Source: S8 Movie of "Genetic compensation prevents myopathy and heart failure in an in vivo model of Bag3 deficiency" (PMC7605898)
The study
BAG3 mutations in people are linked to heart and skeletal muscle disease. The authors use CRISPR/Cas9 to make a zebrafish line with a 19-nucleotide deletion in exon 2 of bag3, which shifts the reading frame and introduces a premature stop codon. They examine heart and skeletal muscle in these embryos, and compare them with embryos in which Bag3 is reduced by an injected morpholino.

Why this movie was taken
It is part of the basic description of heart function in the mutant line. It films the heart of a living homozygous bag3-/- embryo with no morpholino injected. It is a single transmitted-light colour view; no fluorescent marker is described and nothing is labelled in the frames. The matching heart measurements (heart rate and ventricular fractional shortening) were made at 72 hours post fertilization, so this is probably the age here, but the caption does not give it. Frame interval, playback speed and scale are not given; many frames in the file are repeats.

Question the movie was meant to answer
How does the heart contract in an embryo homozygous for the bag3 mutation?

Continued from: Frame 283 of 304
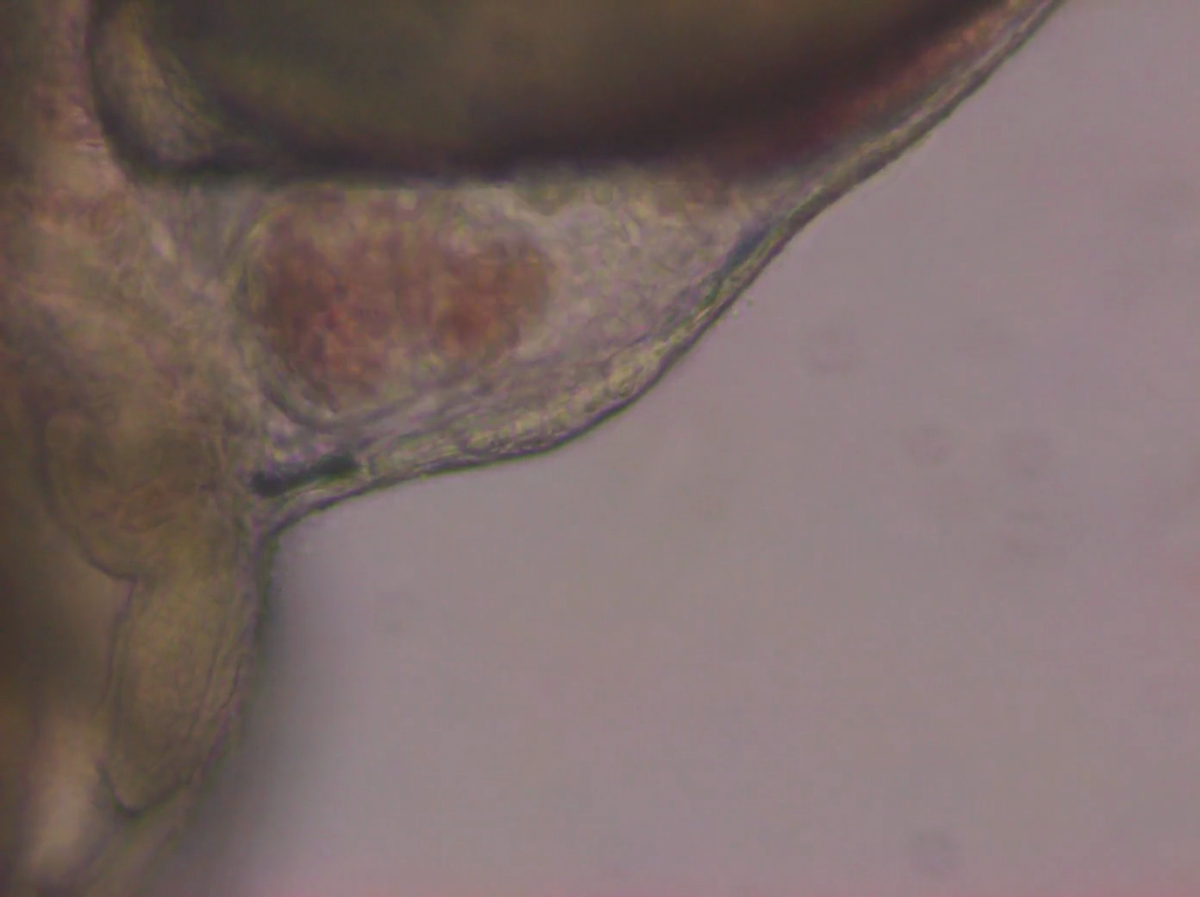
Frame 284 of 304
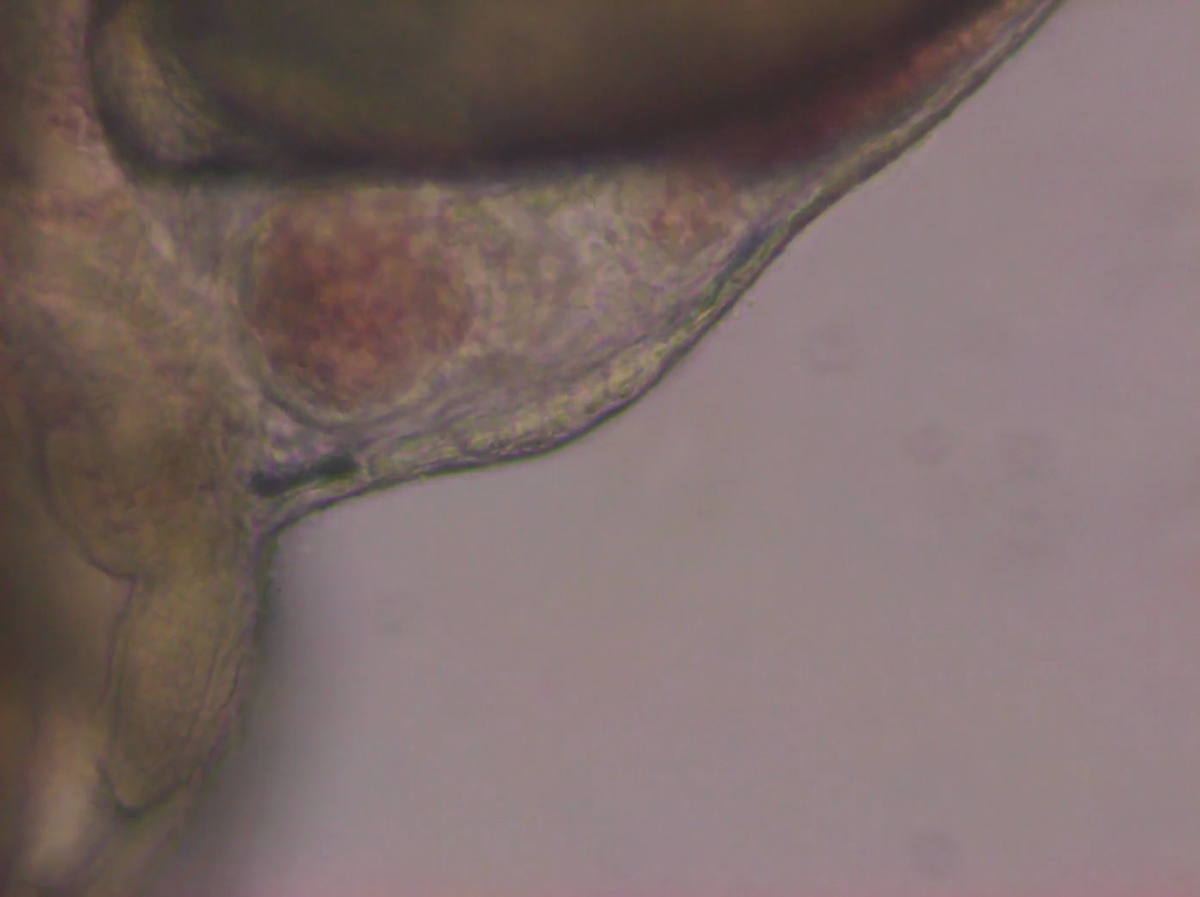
The mutant atrium has completed its contraction and the ventricle is at or near its fullest, ready to eject. The rounded bolus that remained on the atrial side is gone, leaving only a faint tint, while the ventricular blood pool is denser and sharply rounded. Most of the bolus therefore probably crossed the canal. The ventricular wall stays pressed against the yolk and its outer contour barely grows, so the last blood seems mainly to pack the chamber more tightly.

A pale gap now borders the pool where blood was continuous before, as expected if the canal cushions or early valve leaflets have closed, though they are not resolved. Fresh red cells gather at the venous end, probably as the atrium begins to relax; slight reflux into the veins cannot be excluded.

This tempers my frame 245 suggestion of blood left behind: here, at most a little remains. Atrial emptying thus stays effective without intact bag3.

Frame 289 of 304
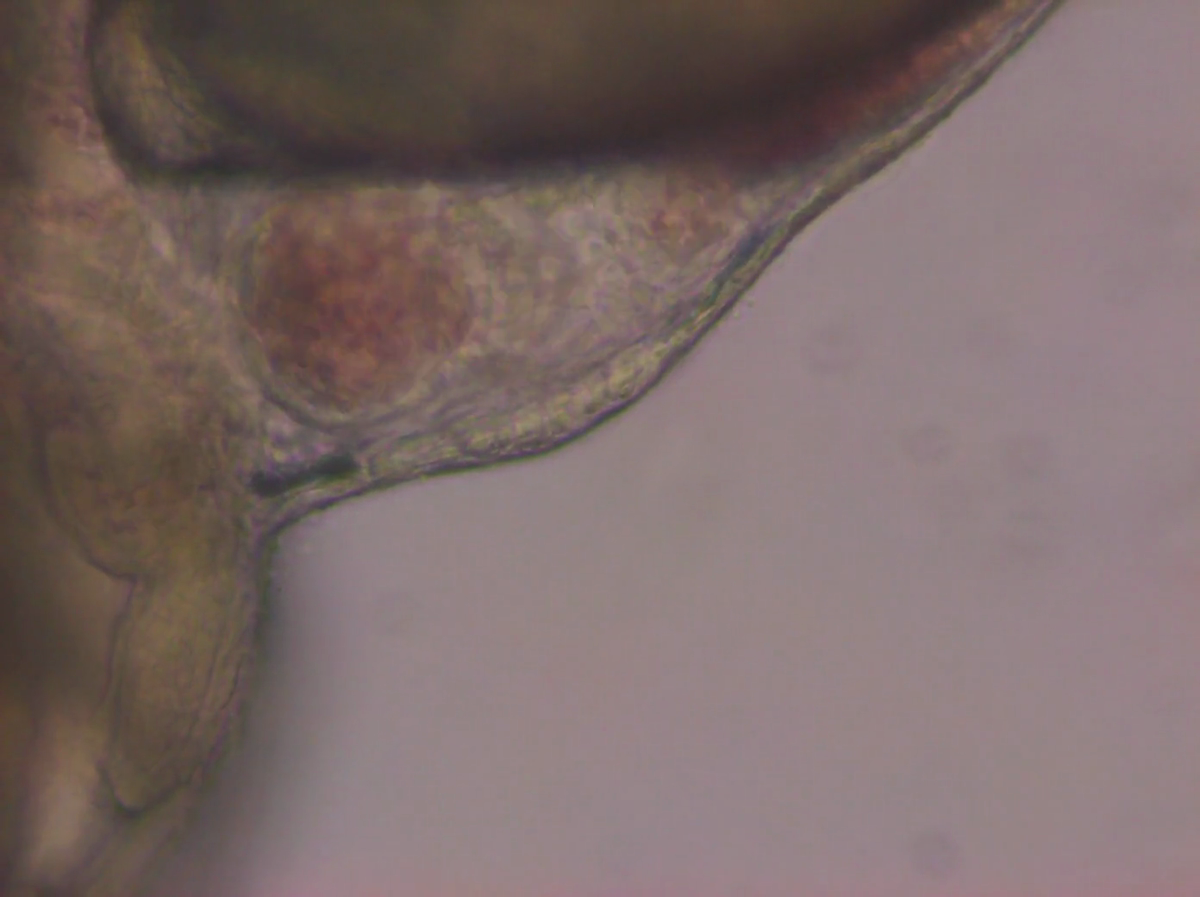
The mutant heart shows no new movement here: the ventricle remains full and rounded against the yolk, the atrium nearly clear, and the small group of red cells at the venous end unchanged. This is very probably a repeated image once more, because those incoming cells should keep advancing as venous pressure refills a relaxing atrium, even if the ventricle were briefly holding its volume before ejection.

A real isovolumic phase, when the ventricle builds pressure with both its inlet and outlet shut, would fall at about this point in the cycle, but this hold cannot be taken as a sign of it, nor of delayed ejection without intact bag3. For the same reason, the persisting pale gap at the canal adds no fresh evidence that the inlet stays closed; that must be judged once ejection begins.

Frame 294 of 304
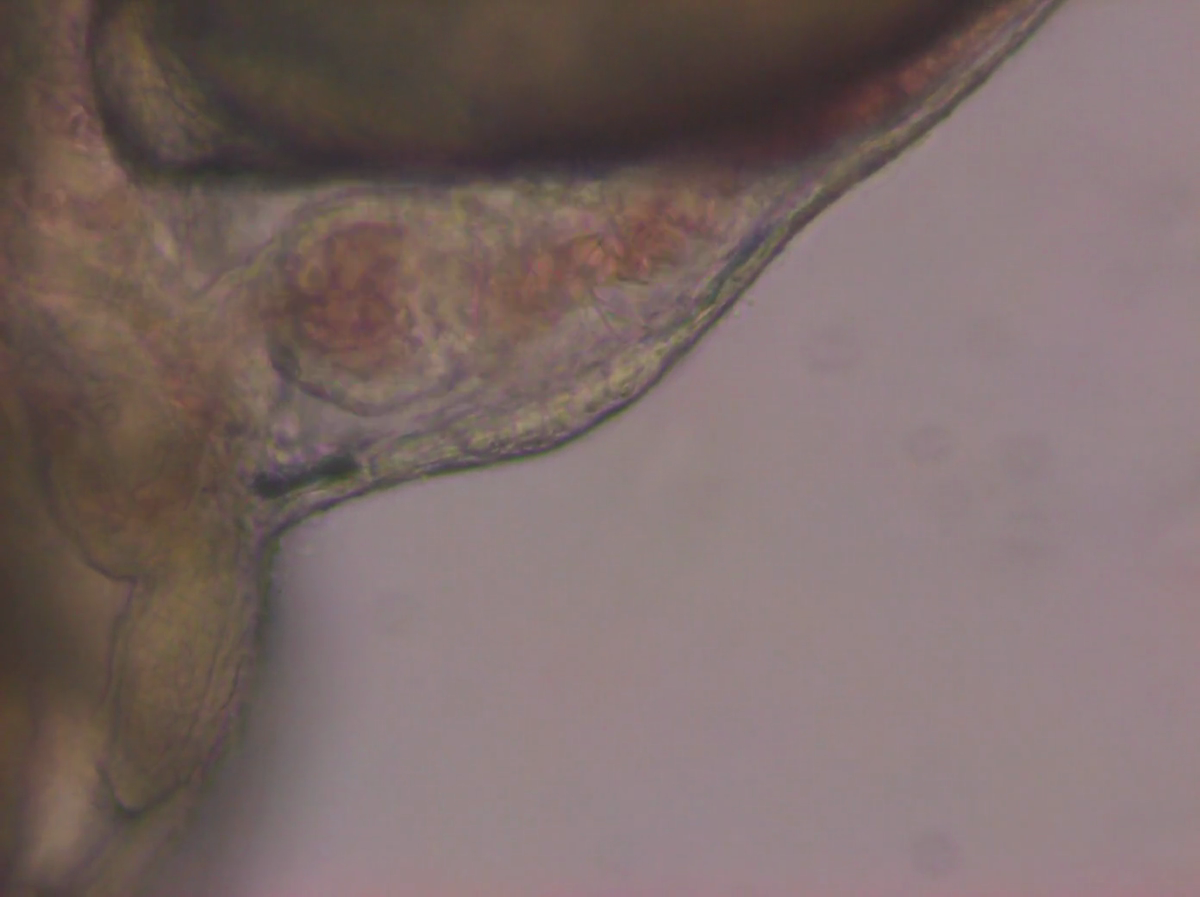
The mutant ventricle has begun its next ejection while the relaxing atrium refills. Ventricular cardiomyocytes shorten and draw the head-side wall toward the canal, with smaller inward shifts on the yolk and ventral sides. The blood pool shrinks much more than the outer contour and sits inside a broad pale rim, which fits myocardium thickening as it shortens. The pool's uneven edge could reflect inner muscle ridges (trabeculae), which begin forming around this age in other zebrafish, but folding of the contracting wall is equally possible.

Tint strengthens in the tissue on the ventricle's head side, as expected if blood is entering the outflow tract. Red cells now reach from the venous end toward the canal. A pale strip still separates them from ventricular blood, so the inlet probably stays largely closed as pressure rises, though a small leak could be missed.

This matches earlier early ejections, so contraction remains repeatable without intact bag3. The heart then holds still, very probably a repeated image.

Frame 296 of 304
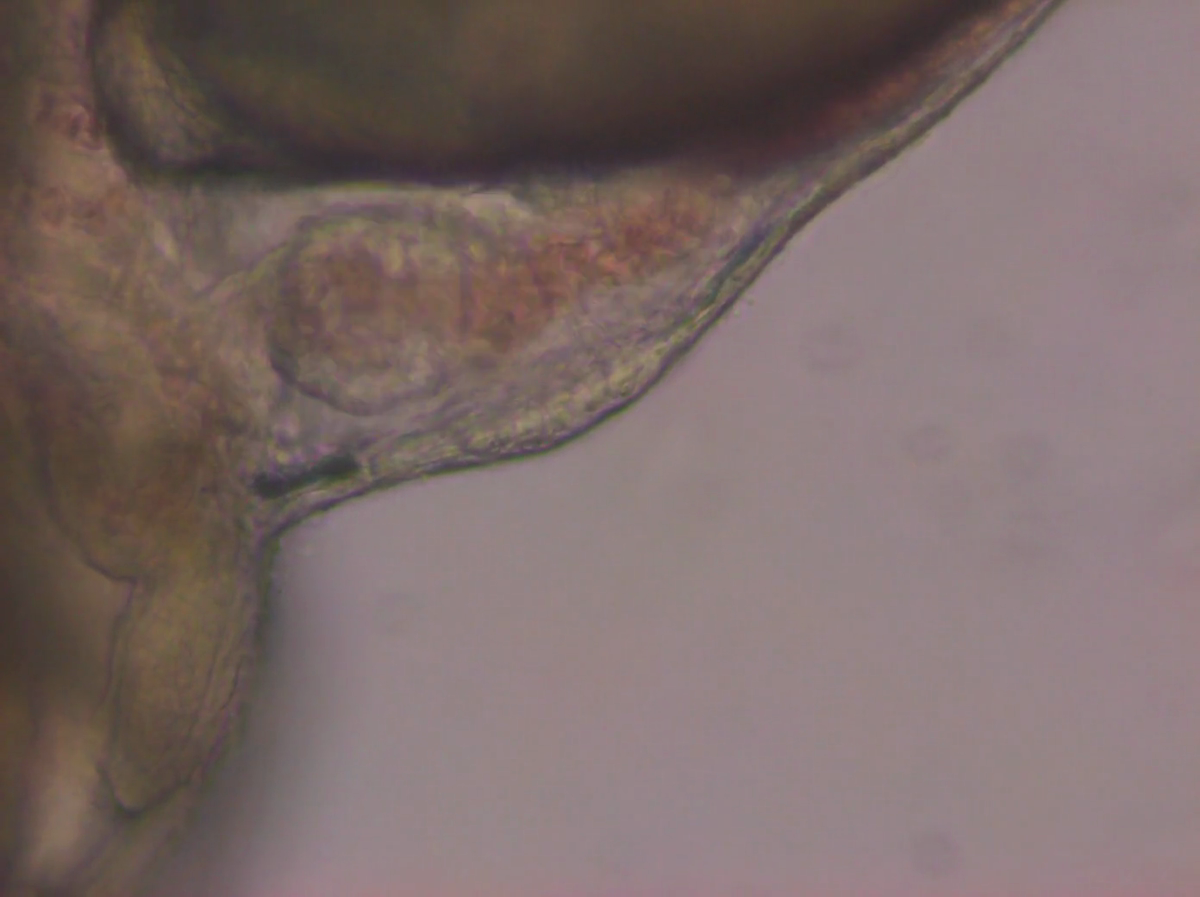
The mutant ventricle passes from early to mid-ejection while the relaxing atrium fills up to the canal. Ventricular cardiomyocytes go on shortening: the yolk-side wall pulls off the yolk and opens a clear space there, and the blood pool fades to a pale, patchy core, while the head-side and ventral outlines barely move. Tint also fades in the tissue just head-side of the ventricle and deepens slightly in a small spot farther into the head, perhaps as the ejected pulse moves into arteries, though no vessel can be traced.

Red cells now pack the atrium from its venous end to the canal, and the pale strip there is lost, as in earlier mid-ejections. A sharp step in blood density remains at a thin line between the chambers, which suggests a partition and favours venous filling with chamber overlap. The recurrence makes this a regular feature of the beat, but a small leak through immature valves remains possible.

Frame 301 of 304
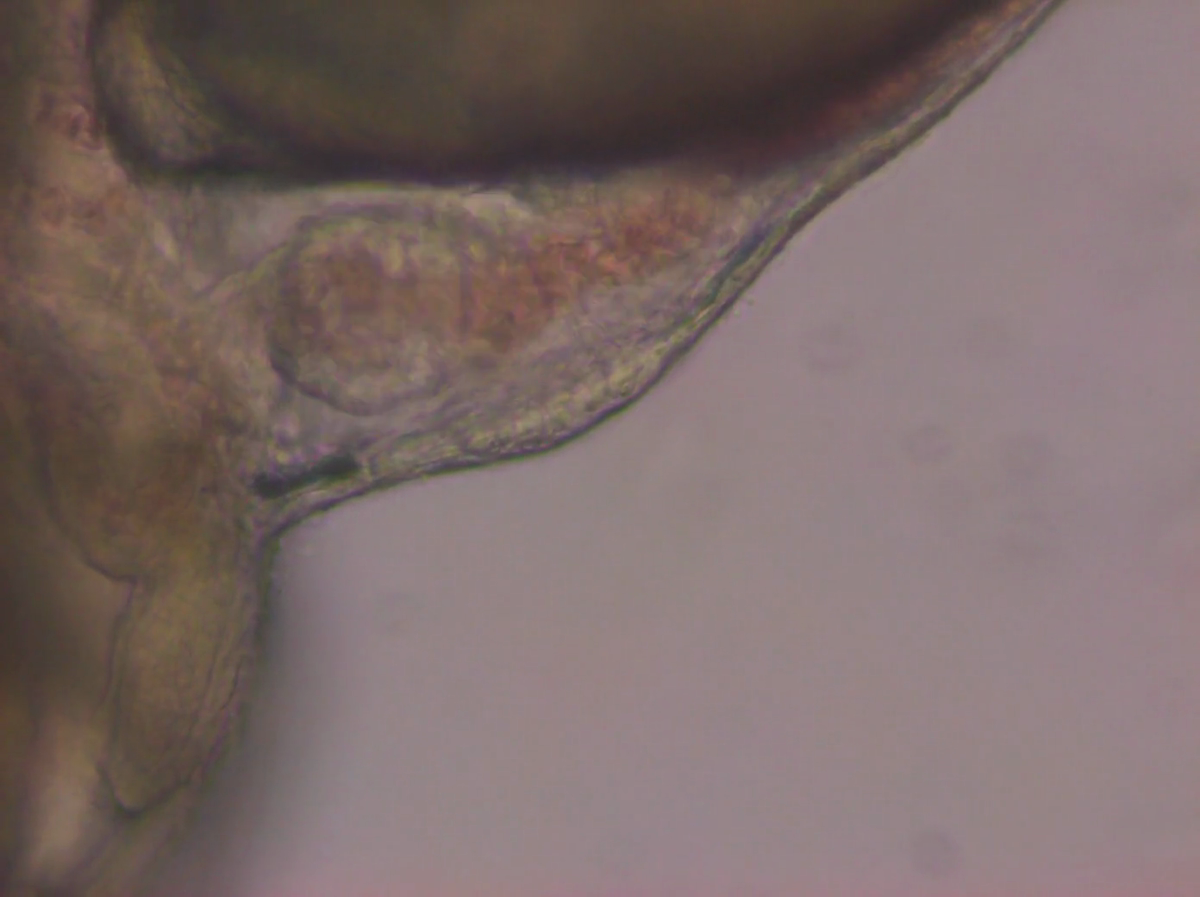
The mutant heart shows no new movement here: the ventricle stays in mid-ejection, with its pale, patchy blood core and its wall drawn off the yolk, and the atrium stays packed with red cells up to the canal. This is very probably a repeated image. A ventricle still ejecting should keep losing blood, and one that had stopped should begin to slacken, while venous blood kept entering the atrium, yet the wall, the blood core and the atrial cells all keep their places.

The blood left in the ventricle is therefore not evidence of incomplete emptying without intact bag3, because in earlier beats the same core faded to a trace after this phase. Nor does the unchanged step in blood density at the thin line between the chambers add support for a closed canal, since a leak shows only as movement.

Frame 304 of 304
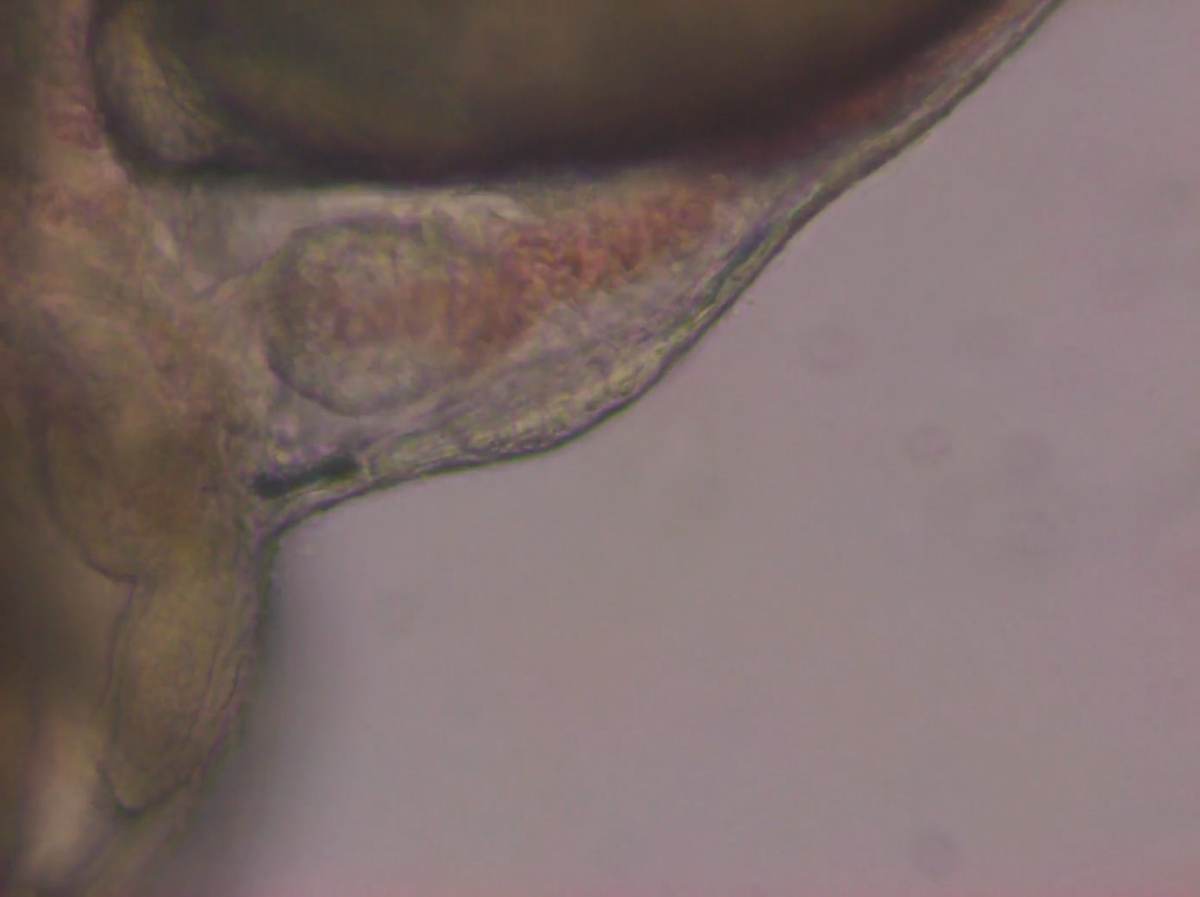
The mutant ventricle moves from mid- to late ejection while the relaxing atrium nears full. Its cardiomyocytes draw the yolk-side wall slightly farther off the yolk, and the blood core fades most on the head side, leaving a pale band toward the canal. Ejection thus continues after frame 301, supporting a repeated image there rather than a ventricle stuck half-emptied.

Atrial red cells now form a denser mass from the venous end to the canal. The sharp step in blood density I took at frame 296 as a sign of a partition has softened, so it is weaker evidence for a closed inlet; chamber overlap, residual ventricular blood or a small leak could explain the continuity. The last images are very probably repeats.

Across the movie, this homozygous bag3 mutant heart contracts rhythmically, atrium before ventricle, and repeatedly empties and refills. Compensation by other chaperones is possible but untested here, and normal strength would need measurement against siblings.

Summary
The heart is a two-chamber pump: the atrium takes venous blood from the yolk side and drives it through the atrioventricular canal into the ventricle, which ejects it toward the gills and body. In this bag3 mutant the same order recurs for about seven cycles. The ventricle fills seven times, near frames 12, 55–61, 105, 146–152, 195, 237 and 284, on average about 45 frames apart; real time is unknown.

In each beat, ventricular cardiomyocytes shorten, the wall leaves the yolk, and the red-cell pool fades (frames 207, 296–304) while the relaxing atrium refills. Blood tint rises in tissue on the ventricle's head side one to two distinct images after the ventricle is full, as expected for ejected blood reaching the outflow vessels. The ventricle then slackens (before frame 195; frame 277). The atrium empties from its venous end, and the ventricle rounds up against the yolk (frames 278–284). Frame 1 matches frames 86 and 129, so the movie opened as ejection gave way to relaxation, just before an atrial contraction; it ends slightly earlier in the cycle, in late ejection.

Still stretches (such as frames 195–200 and 284–289) are repeated images, not pauses: the file holds only 51 distinct images. The pericardium never looks clearly swollen.

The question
The homozygous mutant heart contracts rhythmically, atrium before ventricle, and repeatedly fills and empties. The movie answers this clearly for beat order and for the presence of contraction and relaxation in both chambers: compare the full ventricle at frames 152 and 284 with ejection at frames 207 and 304.

It answers only partly how well the heart contracts. There is no sibling control, time scale or calibrated size, only one embryo, and about seven distinct images per beat. Heart rate, shortening speed, mild weakness or small rhythm changes cannot be judged. The paper's movies of a wild-type heart with a bag1 morpholino and a mutant heart with the bag3 morpholino also beat regularly, at about six to seven distinct images per cycle, but their views and treatments differ. Nor does this movie show why function persists: Bag3 may be dispensable at this stage, or maternal product, residual protein or related chaperones may substitute. Independent zebrafish bag3 frameshift mutants likewise had no evident embryonic phenotype, yet had reduced heart pumping when examined as adults at six months (PMC6826022), so a working embryonic heart does not exclude later disease.

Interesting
1. The ventricle slackens before most blood enters, then fills mainly with atrial contraction. Recurrence in every full cycle (for example frames 92, 135 and 182) makes this fairly certain, but a subtle relaxation defect is only a possibility, because normal adult zebrafish also depend on the atrial kick (PMC5278526). High-speed imaging of wall motion and a calcium reporter in mutants and siblings would test it.

2. The pale gap at the canal in early ejection is lost by mid-ejection (frames 201–207, 294–296). Chamber overlap, venous filling or a small leak could explain this. At 72 hours valve cells are reported to be too few to prevent backflow fully (PMC6831700), so a leak would not by itself be a mutant effect; confidence in one is low. Fast light-sheet tracking of labelled red cells and endocardium would show flow direction.

3. The blood pool shrinks much more than the ventricular outline (frames 284–304), whose yolk-to-ventral width falls by roughly a fifth to a quarter, suggesting inward thickening of the myocardium. I am moderately sure, since a projected view and red-cell density can mislead. Three-dimensional imaging of a myocardial reporter would measure wall thickness, and raising workload could expose weakness hidden at rest.

